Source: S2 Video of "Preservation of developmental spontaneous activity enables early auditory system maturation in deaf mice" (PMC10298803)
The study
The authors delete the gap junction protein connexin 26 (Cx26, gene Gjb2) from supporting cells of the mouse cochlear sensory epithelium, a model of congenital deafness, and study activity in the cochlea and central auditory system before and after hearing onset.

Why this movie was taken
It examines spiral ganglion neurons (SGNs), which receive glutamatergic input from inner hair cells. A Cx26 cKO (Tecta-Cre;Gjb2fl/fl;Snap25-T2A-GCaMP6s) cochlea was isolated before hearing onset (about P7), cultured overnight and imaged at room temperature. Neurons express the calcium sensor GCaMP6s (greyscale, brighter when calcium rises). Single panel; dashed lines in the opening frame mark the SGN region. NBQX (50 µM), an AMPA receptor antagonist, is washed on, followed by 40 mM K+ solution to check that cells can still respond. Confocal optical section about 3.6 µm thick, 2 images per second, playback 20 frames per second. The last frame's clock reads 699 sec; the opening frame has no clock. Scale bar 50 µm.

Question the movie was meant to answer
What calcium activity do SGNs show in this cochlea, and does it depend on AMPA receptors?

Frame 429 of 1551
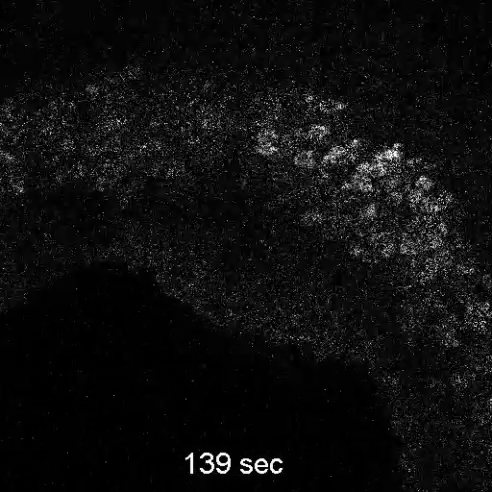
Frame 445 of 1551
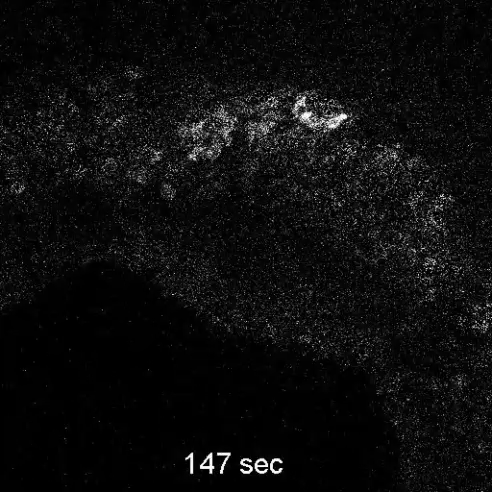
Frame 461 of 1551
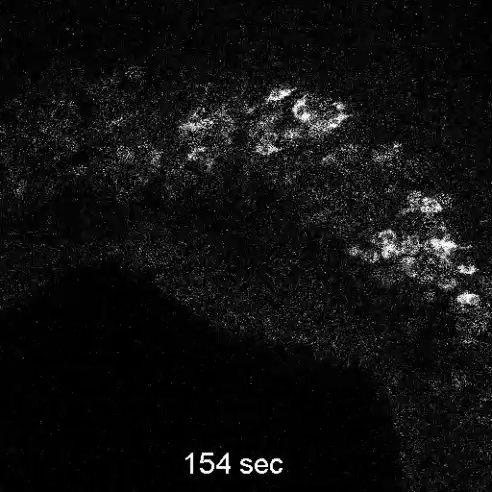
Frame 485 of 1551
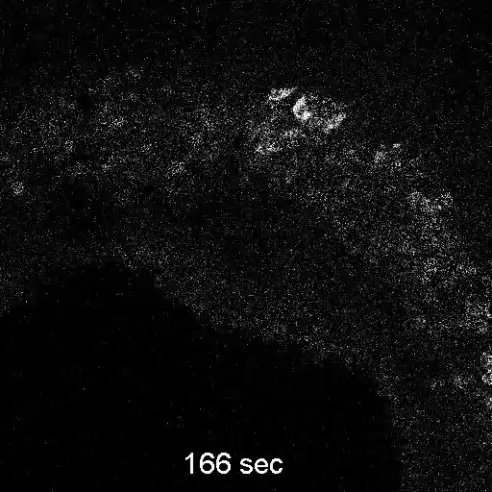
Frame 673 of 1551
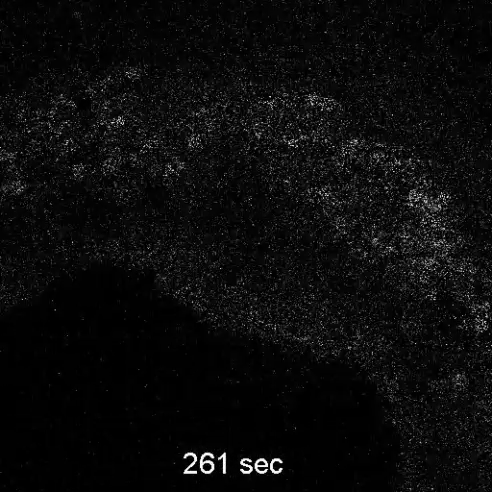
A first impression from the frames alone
Nearly the same set of SGNs is active at 154 s and 252 s, arranged as a strip along the neurite direction. Seen: the active set at 154 s (frame 461) and 252 s (frame 656) matches closely. Both contain one narrow row of somata, a patch above its outer end and two separate somata farther along, while other neurons nearby stay dim. The row runs parallel to the lit neurite that leaves its outer end. Established: a mature type I SGN usually contacts one inner hair cell through a radial peripheral process. Inference: the strip may be the somatic footprint of one hair cell or a small set of them, so bursts could map hair cell to neuron wiring in a cochlea without supporting-cell Cx26. The notes report repeating groups, but not this near match or its alignment with neurites.

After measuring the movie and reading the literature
Same ear neurons fire together again in bursts
In one cochlea whose supporting cells lack connexin 26, two bursts about 98 seconds apart lit 19 of the same auditory neurons (out of 23 and 21), and in two of four overlapping regions neurons lined up along the nerve fibres tended to be active together, which fits each burst reporting a short stretch of several hair cells.

Before hearing starts, supporting cells make hair cells fire in bursts, and hair cells drive spiral ganglion neurons. Did two bursts in a Cx26-deleted cochlea use the same neurons, and does their layout reveal wiring?

First, the limits. No hair cells are visible here, no single hair cell was stimulated, and no control movie of these neurons is supplied. The cause is untested, and everything below comes from one cochlea.

The repeat is real. Events at frames 463 and 655, about 98 s apart, share 19 neurons of 23 and 21. Their match, 0.84, exceeds the 0.54 expected if each cell took a near neighbour's value, and it survives wider spacing of the measured cells (0.81 vs 0.48). Drift is negligible. It is not special: of 55 event pairs, 7 beat the neighbour null at p < 0.01 with wide spacing, in three main groups of events. Six of the 17 clearly correlated pairs do not beat it even at p < 0.05, one repeat I first accepted (295/625) fails, and one pair across groups (532/655) passes. So the sets recur and overlap in part; they are not sealed units.

The 'strip' is only partly right. The row is neurite-parallel, but the whole footprint lies along the ganglion, at about 140 degrees, and within its outline nearly every neuron took part in at least one of the two events. A test without choosing a row does favour the fibre direction: pairs along fibres are more correlated than pairs across them near the finding (difference 0.26) and at upper right (0.18), both p = 0.002 against round surrogate events, with the two events left out. At top and left the difference, 0.07, is not significant. The two positive regions share 16 cells.

The single hair cell reading fails for the whole set: more than 20 somata in one thin section exceed the 10-20 neurons one hair cell contacts, and the footprint is nearly 100 um wide. About ten hair cells per supporting-cell event, as the paper plots, would fit. In vivo, terminals are likewise recruited together mainly when several hair cells fire. I put a several-hair-cell stretch, relayed through ordered fibres, at about 75%.

The paper reports grouped, AMPA-dependent events. I did not find recurring sets or fibre alignment in the passages and figures read. Ordered radial wiring is established, so this is a new example of a known principle. Imaging hair cells and neurons together, in control and cKO tissue, would decide how many hair cells one row represents.

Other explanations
1. One hair cell or a very few (first reader): about 5% for the whole set, about 15% for the narrow row alone. For: the row is narrow and neurite-parallel. Against: cell count, 97-99 um width, different recombination of parts in 532/736.
2. Proximity only: about 8%. For: nulls are already 0.28-0.54 for the pairs first tested; 6 of 17 overlapping pairs do not beat it at 15 px spacing; two regions show no direction effect. Against: 463/655, 532/736 and 331/766 beat it at both spacings and both radii.
3. Responsiveness mask, so the same expressing, in-focus cells always show: about 5%. Against: values scaled to each cell's maximum; 463/736 do not match beyond neighbours. It may contribute, since a 3.6 um section sees only part of each set.
4. Scan or optical artefact: about 5%. For: axis near the finding is horizontal, background has weak horizontal bias (coherence 0.24-0.34). Against: axes of 11, 36 and 44 deg elsewhere; repeat survives 15 px ROI spacing.
5. Coupling among SGNs or glia along bundles: about 2%. NBQX block argues for synaptic drive but does not exclude coupling after it.
6. Supporting-cell hot-spots as cause of the recurrence: cannot tell. In S1, event overlap equalled random placement (cKO 15 events, 0.42 vs 0.44; control 20 events, 0.50 vs 0.51).

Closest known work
Nearest opened: PMC11695946 (passages), in vivo SGN terminals. Same: SGN input recruited together when several IHCs are active (whole visible pool in 22.1% of coordinated vs 1.4% of single-IHC events). Differs: terminals, not somata; no recurring soma sets in the passages read.
PMC10298803 (source, passages): same movie, grouped events; no set matching.
PMC7015667 (passages): ISCs, IHCs and SGNs active together in restricted zones of excised cochlea, measured with large ROIs; no cell-by-cell recurrence in passages read.
PMC13237392 (review, passages): one IHC per type I SGN, 10-20 SGNs per IHC.
Search openings only, not opened: PMC4819185 (Dcc, SGN placement), PMC7904830 (human tonotopic map), PMC8871368, PMC6077211.
Left as new: cell-level recurrence of SGN sets in this cKO cochlea and its partial alignment with the oblique fibre course.

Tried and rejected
295/625 as a further repeat: lost at 15 px ROI spacing (p = 0.13; 0.055 with a 40 px null).
766/838: intermediate, p = 0.011 in a check, 0.02 and 0.06 in a check.
Sharply separate ensembles: rejected, 532/655 beats the null across sets.
Cell-permutation null for direction: replaced by isotropic surrogate events, same verdict, 2 of 4 regions. The surrogate's event number and widths were my choice.
Onset order: 463/655 rho 0.26, p = 0.37, n = 14; 331/766 rho 0.82, p = 0.001, n = 12; other four not significant; 1.5 s sampling too coarse.
Silent cells between active ones: only 1 of 23 ROIs inside the hull was dim in both events. This goes against the first reader's 'other neurons nearby stay dim' within the footprint.
Boxed row axis: biased.
Hessian ridge axis: opening image gave 130 deg near the finding, low coherence; replaced by line filters. In early high-K+ frames the left region gave 22 deg, against 44-55 later.
Gaussian-envelope residuals: R2 0.10-0.66, some fits at bounds; residual r 0.63 for 463/655.
A check returned nothing and is not used; a fibre step in a check crashed and was rerun in a check.

